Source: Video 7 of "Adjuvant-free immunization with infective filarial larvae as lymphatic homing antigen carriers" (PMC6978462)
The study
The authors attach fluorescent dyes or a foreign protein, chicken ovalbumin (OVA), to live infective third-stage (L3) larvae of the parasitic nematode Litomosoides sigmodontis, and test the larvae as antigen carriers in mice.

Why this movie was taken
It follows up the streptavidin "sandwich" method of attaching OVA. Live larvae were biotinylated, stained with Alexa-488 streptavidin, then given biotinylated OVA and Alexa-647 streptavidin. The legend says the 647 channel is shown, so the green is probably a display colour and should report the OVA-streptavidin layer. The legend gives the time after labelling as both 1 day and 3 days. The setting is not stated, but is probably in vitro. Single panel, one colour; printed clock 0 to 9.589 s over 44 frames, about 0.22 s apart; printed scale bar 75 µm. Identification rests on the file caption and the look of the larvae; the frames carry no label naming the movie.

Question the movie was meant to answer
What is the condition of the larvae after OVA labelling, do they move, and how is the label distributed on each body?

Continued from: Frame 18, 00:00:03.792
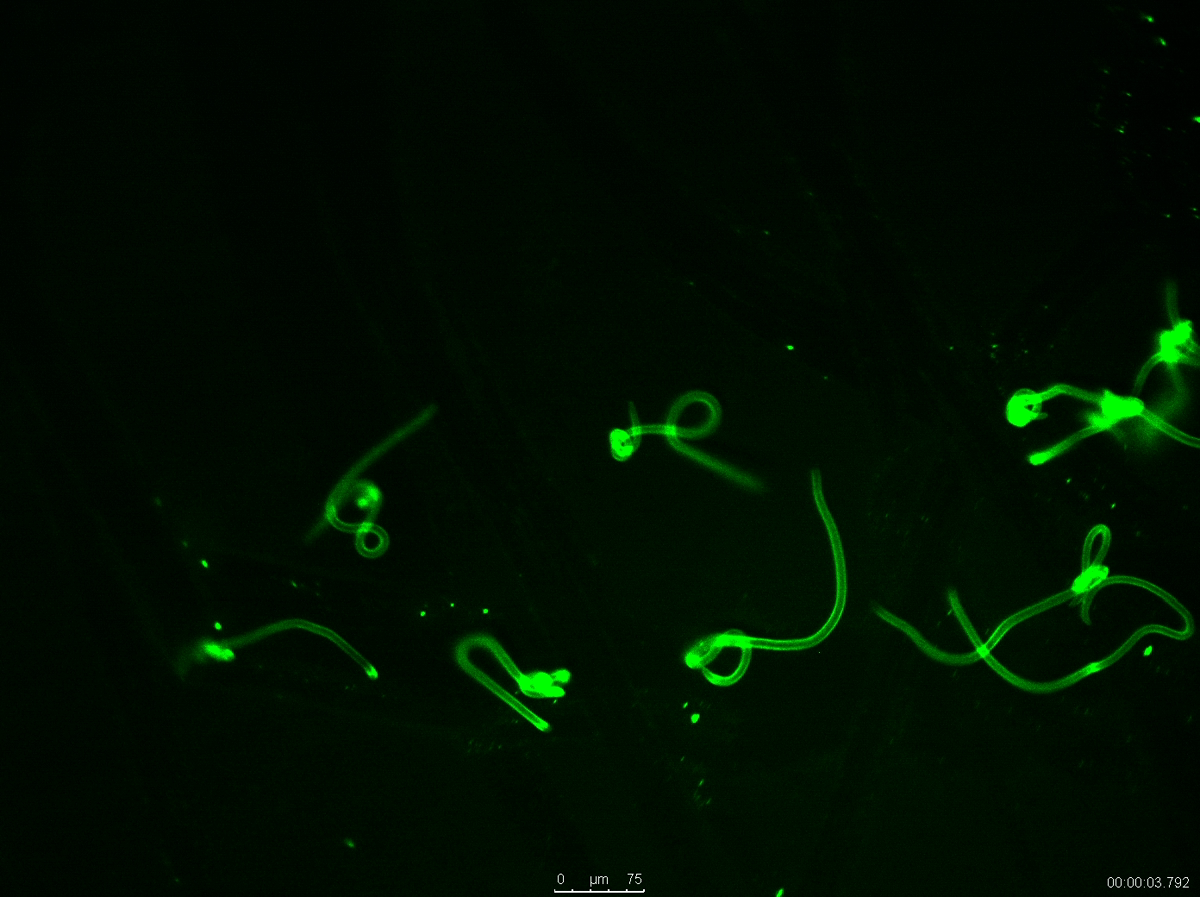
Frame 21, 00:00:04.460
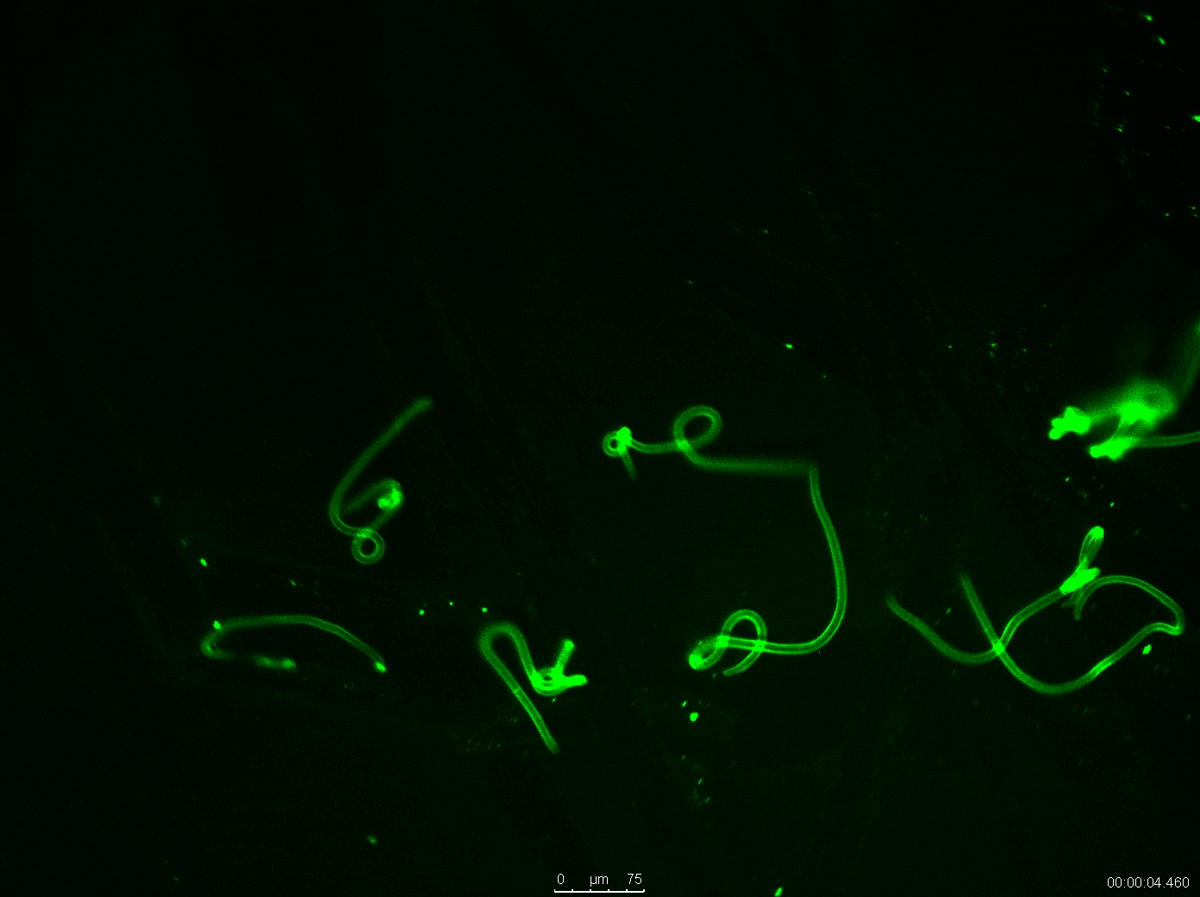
The larvae keep reshaping one region of the body at a time, and since the particles shift only about 1 µm, nearly all of this is their own movement. The simply folded larva opens its clump into a hairpin, laying its end back beneath the body. The larva with a mid-body loop straightens its blurred arm, whose tip travels about 45 µm until it appears to meet its sharper neighbour; the difference in focus suggests they lie at different depths and need not touch. That neighbour slides its end loop steadily across its own body, the top of the loop advancing about 15 µm over the whole 0.67 s while its long arm stays still. Muscle near the end is probably working alone, and gradually.

The edge group contracts abruptly in the last 0.22 s and blurs, probably as bodies tilt out of the focal plane. The unexplained bright segment on the entangled pair persists and travels with the body, which rules out stationary debris but not local tilt or denser OVA. No coat visibly peels.

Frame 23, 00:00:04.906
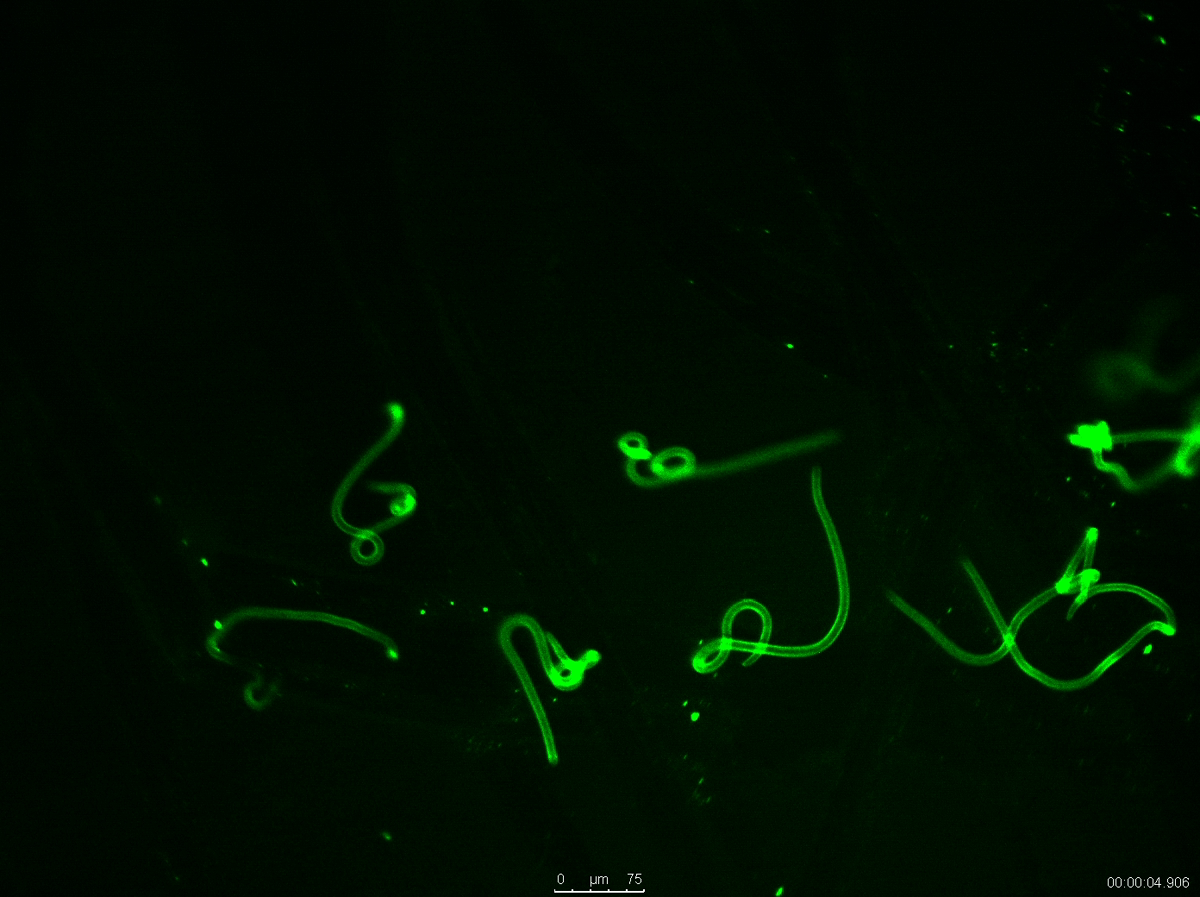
The larvae keep bending by local muscle action; the nearby particles shift by only about 1 µm. The larva with the mid-body loop swings its blurred arm some 25 to 30 µm away from its neighbour's tip, which stays put, so the two were not firmly joined. At the same time it draws its end coil and loop together, roughly halving the gap between them, probably by tightening the bend that links them.

The simply folded larva bunches its end, then swings it away below the body, where it dims and blurs, probably as muscle carries it out of the focal plane. In the edge group, two arms spread from a clump while another length fades to a ghost, a depth change rather than coat loss.

The entangled pair's bright bar splits into thinner arms around a dark gap, again fitting stacked coats. Its unexplained segment keeps the same brightness while the body around it moves, so tilt and denser OVA both stay open. No coat visibly peels.

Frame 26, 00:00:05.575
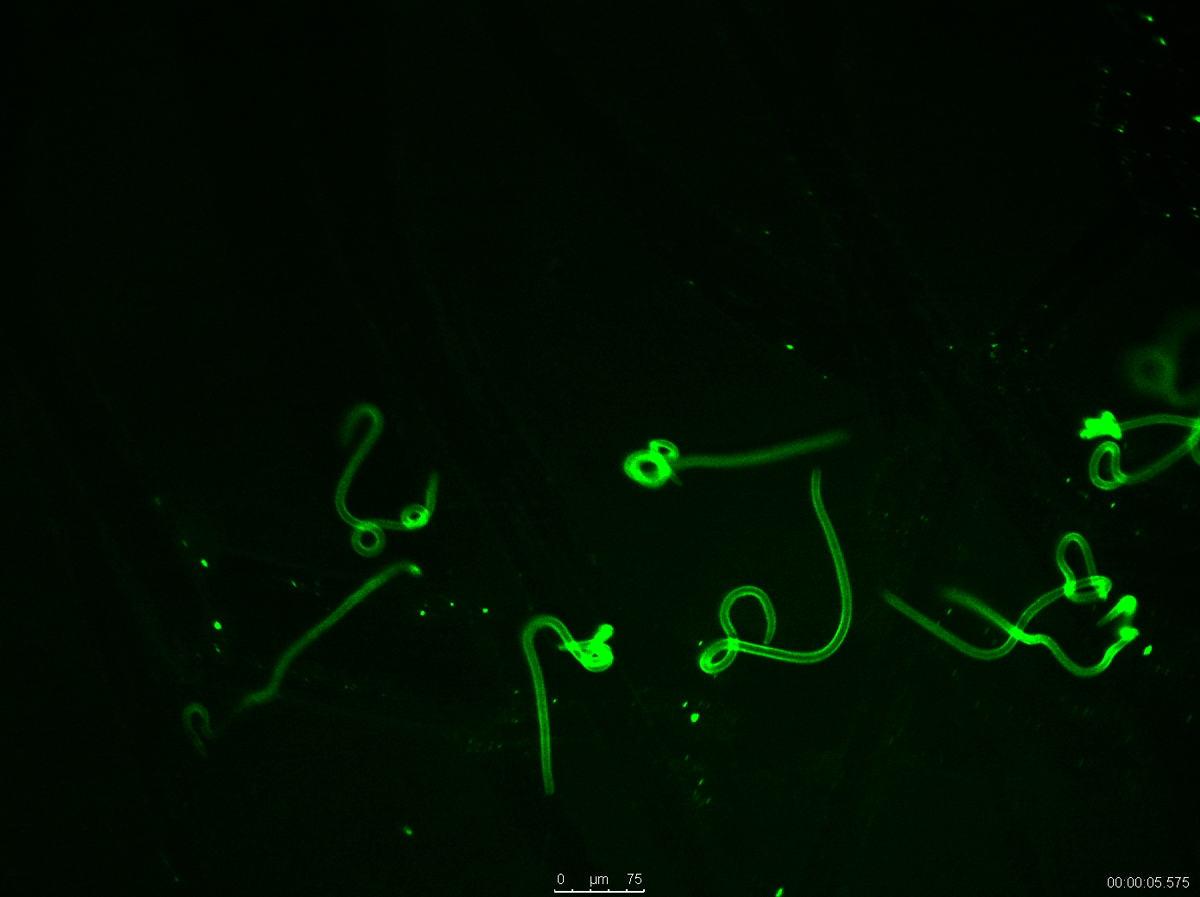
The larvae are still actively bending while nearly all particles stay put, and this time whole bodies and their ends move together. The simply folded larva straightens its curved trunk into a diagonal, its bright tip swinging about 75 µm with each step larger than the last. Probably the muscle holding that curve relaxes as the opposite side shortens. In the larva above it, both ends move around an unchanged middle coil: one sweeps about 50 µm outward, the other unrolls into a hook. The mid-body-loop larva finishes stacking its coil onto its loop, and its neighbour hardly moves.

In the entangled pair, the wide arc buckles within about 0.22 s into a wavy length with a compact end, as another bright fold opens into a two-edged loop. That unfolding, and the unrolling tip that dims, again favour stacked or tilted coat. The edge group's clump stays intense, so denser OVA remains possible there. One bright spot on the simply folded larva's bend stays behind as the body leaves, so it was not attached coat.

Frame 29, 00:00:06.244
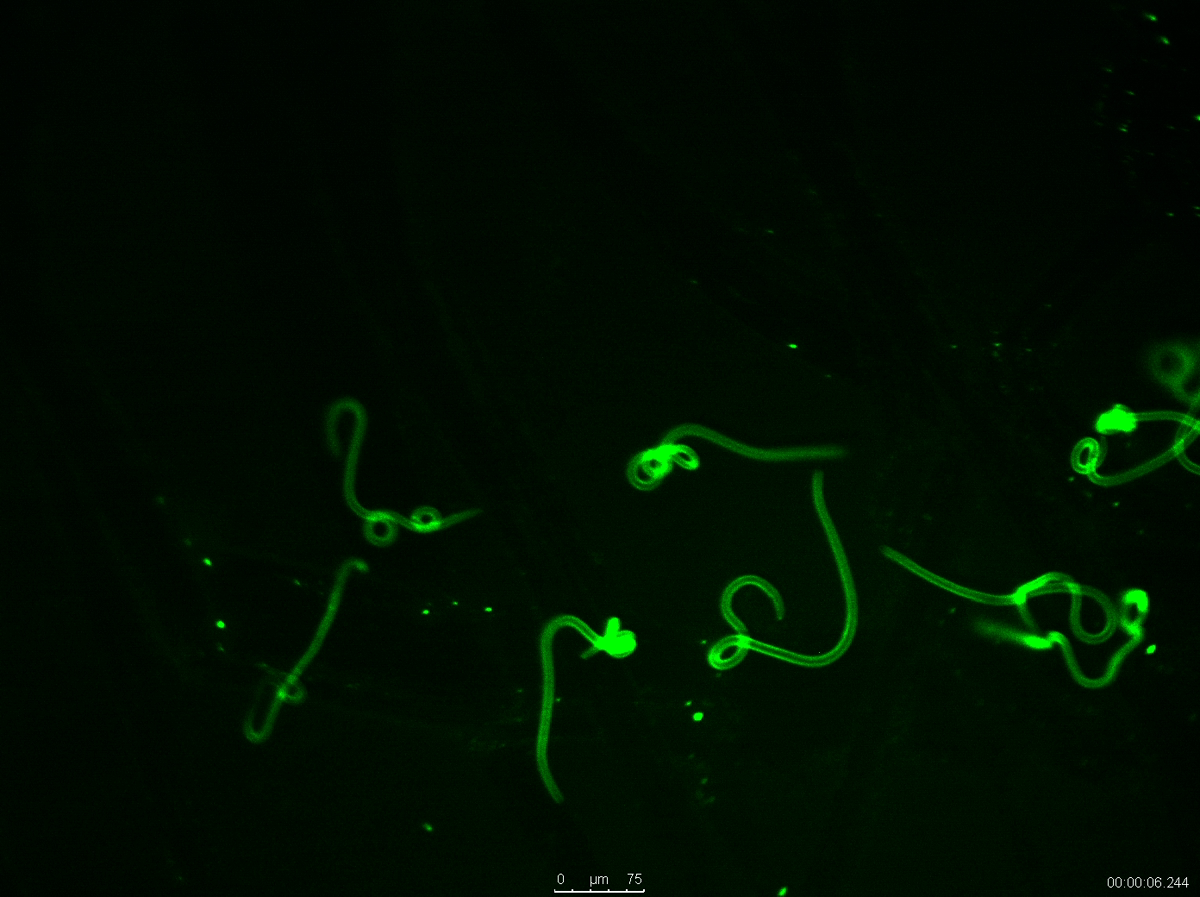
The larvae are still bending vigorously, and particles near most of them drift only about 3 µm. In the entangled pair, one larva throws open the hairpin at its end within 0.22 s, sweeps the blurred end roughly 100 µm sideways in the next 0.22 s, then folds it back over its own trunk. Probably the muscle holding the fold relaxes, then one side shortens strongly. Its trunk also lifts off its partner, so the crossing between them was not fixed. The partner's earlier unexplained segment dims by about a third as that stretch of body changes its bend, which leans toward tilt there. A different bright place, about 80 µm away along the same body, lies between a sharp kink and a blurred arm. It stays bright after the two larvae separate, so the crossing cannot explain it fully; the blurred arm favours tilt, though denser OVA remains possible.

The simply folded larva steepens its trunk and brings its end back across it. Above it, the upright end sweeps outward past an unchanged coil. The mid-body-loop larva develops a growing bend at the base of its formerly straight arm and loosens its stacked coils. The edge clump stays intense. No coat visibly peels.

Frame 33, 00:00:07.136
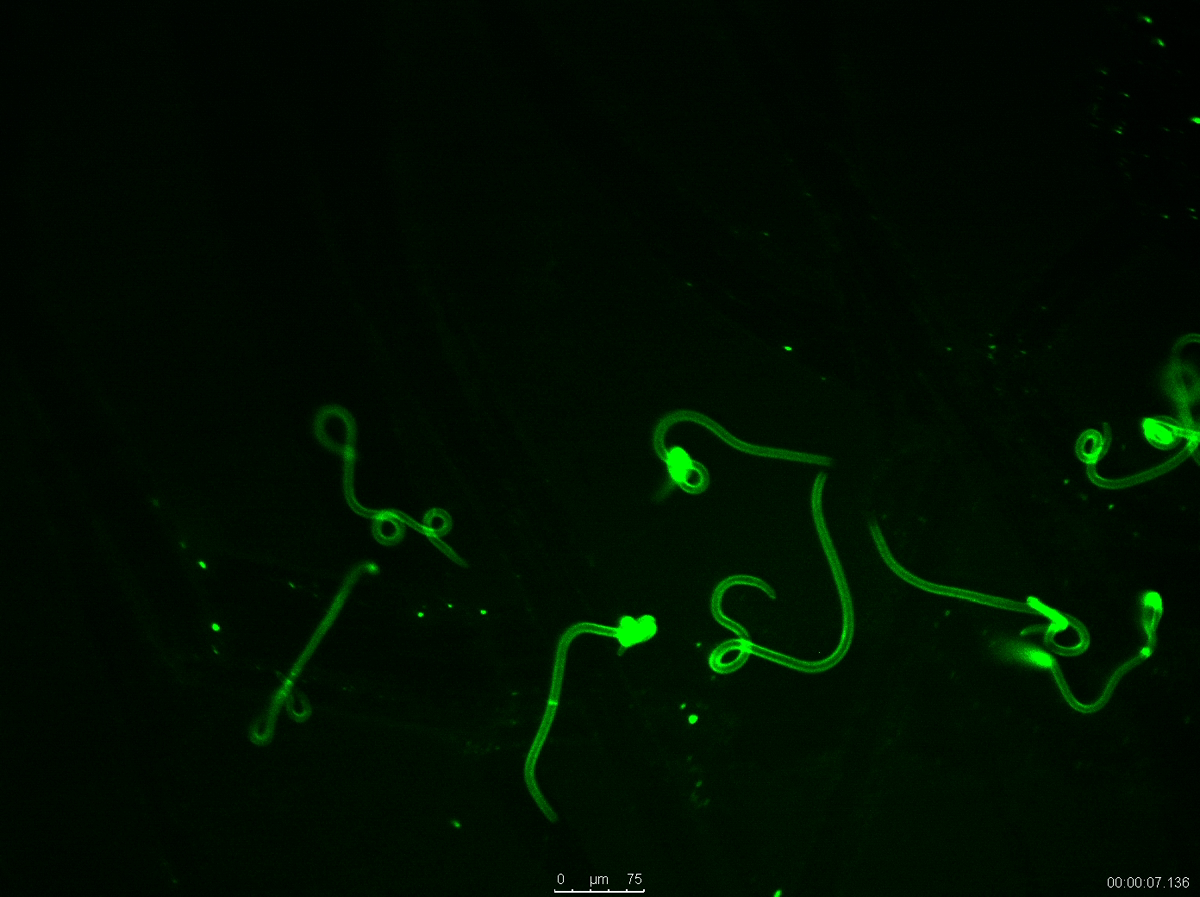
The larvae keep bending, and much of the activity is now coiling, while nearby particles drift only about 5 µm. In the entangled pair, the upper larva pulls its wide end loop in to about 70% of its width, nearly all within the first 0.22 s, then closes it more slowly, probably as muscle keeps shortening along the inside of the bend; its opposite end curls upward. The loop sweeps over the bright place beside the partner's blurred arm and then mostly clears it, yet that place stays bright, so the crossing is not its cause; tilt or denser OVA remains possible.

The mid-body-loop larva deepens the bend at its arm's base, tucking its coils beneath the arm. The larva above the simply folded one closes its hooked end into a loop and swings its other tip about 40 µm.

In the edge group, the intense clump opens dark gaps and resolves into a wound coil, which now favours stacked coat over extra OVA. Two new bright spots on larvae match resting particles that the bodies moved onto.

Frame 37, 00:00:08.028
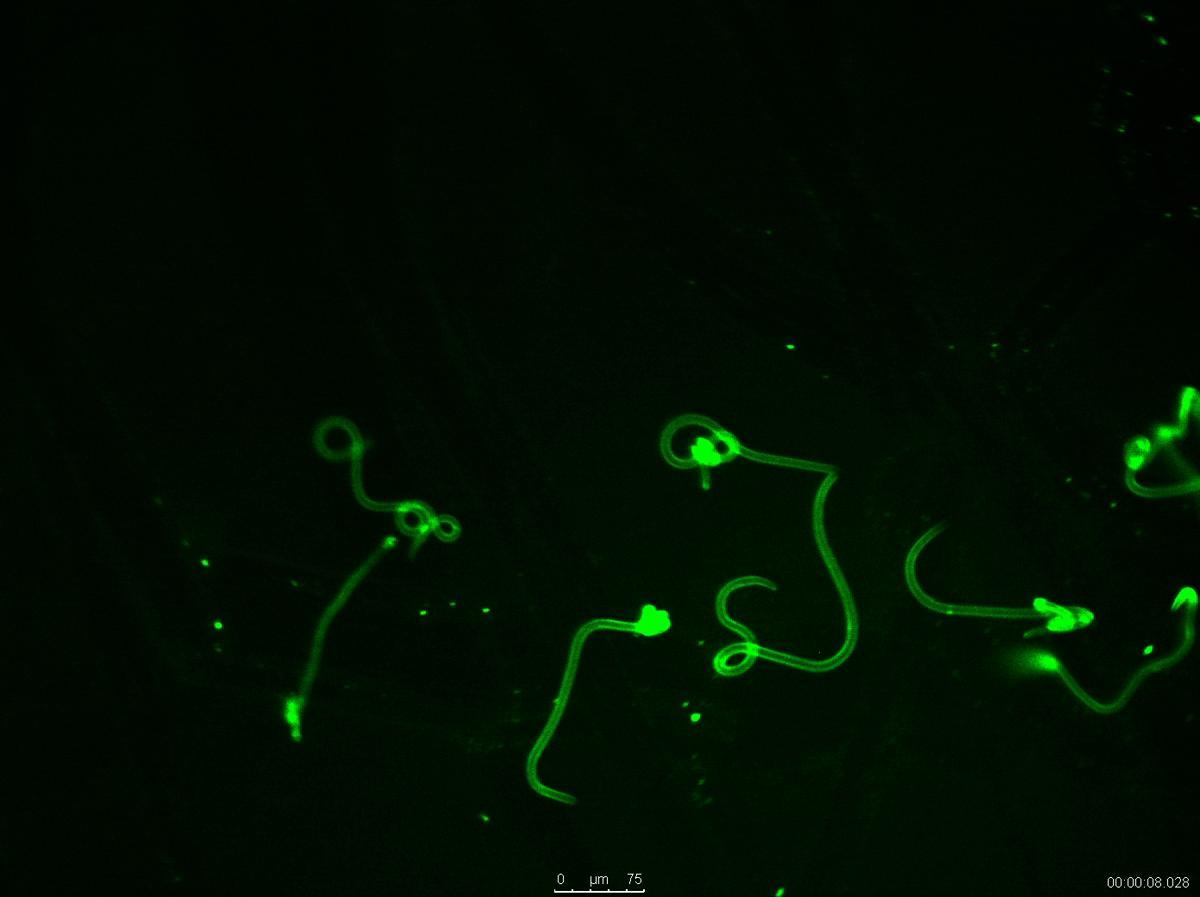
The larvae keep working one body region at a time while particles drift only about 2 µm. In the entangled pair, the upper larva steadily curls its free end into a deep hook, its tip travelling nearly 60 µm, and flattens the opposite loop into a compact wedge. Probably muscle along the inside of each bend keeps shortening. The mid-body-loop larva brings its tucked coils across the base of its arm, closing a ring. The larva above the simply folded one sweeps its free tip under its two coils and draws them together, as its neighbour packs its forked end into a bright clump.

The edge group's wound coil opens into an angular loop, then collapses into bright zigzags within 0.22 s. Gaps and brightness that reverse this fast again favour stacked coat. The partner's bright segment persists beside its blurred arm, so denser OVA there remains unresolved. A bright spot stays behind as the partner's opposite end moves off it, so it was resting debris or shed label.

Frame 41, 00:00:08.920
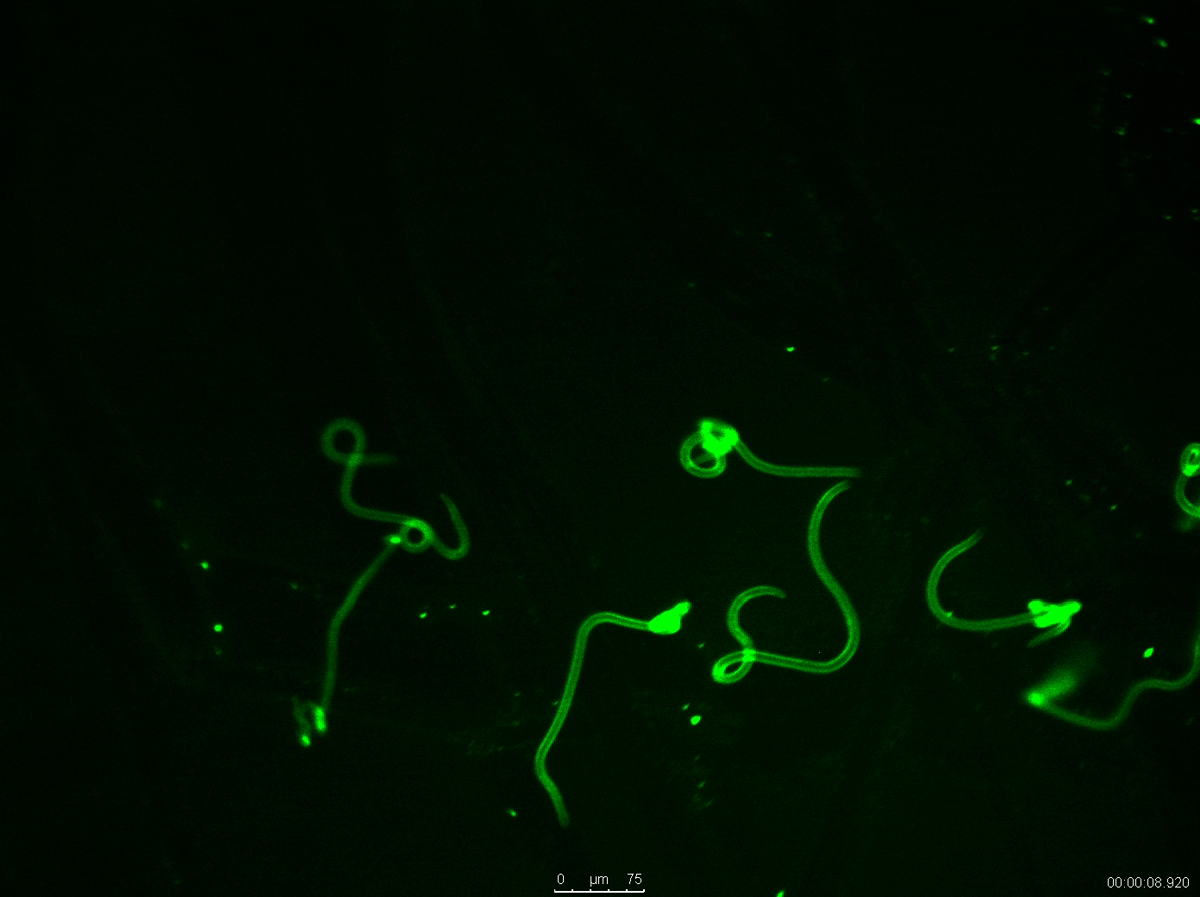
The larvae are still bending under local muscle control, and most particles end within 1 to 3 µm of where they began. The edge group's zigzag snaps into a long straight arm within 0.22 s, probably as contracted muscle relaxes and the pressurised, elastic body springs open, and the arm then passes out of view. The coil beside it stays wound while it is carried about 45 µm to the edge of the field, where part of it is still visible; the frames do not show whether arm and coil belong to one animal. The upper larva in the left pair unrolls its small end coil into a hook, while the coil beside it holds. The mid-body-loop larva tightens its ring, and its arm tip now separates from the neighbour's, so the two were not fastened together.

The partner's blurred arm pivots from one side of its bright segment to the other, and the brightness shrinks to a spot at the pivot. This now favours coat seen edge-on where the body turns out of the focal plane over denser OVA. A spot on the entangled pair's upper larva stays put as the hook shifts past it, confirming resting debris. No coat visibly peels.

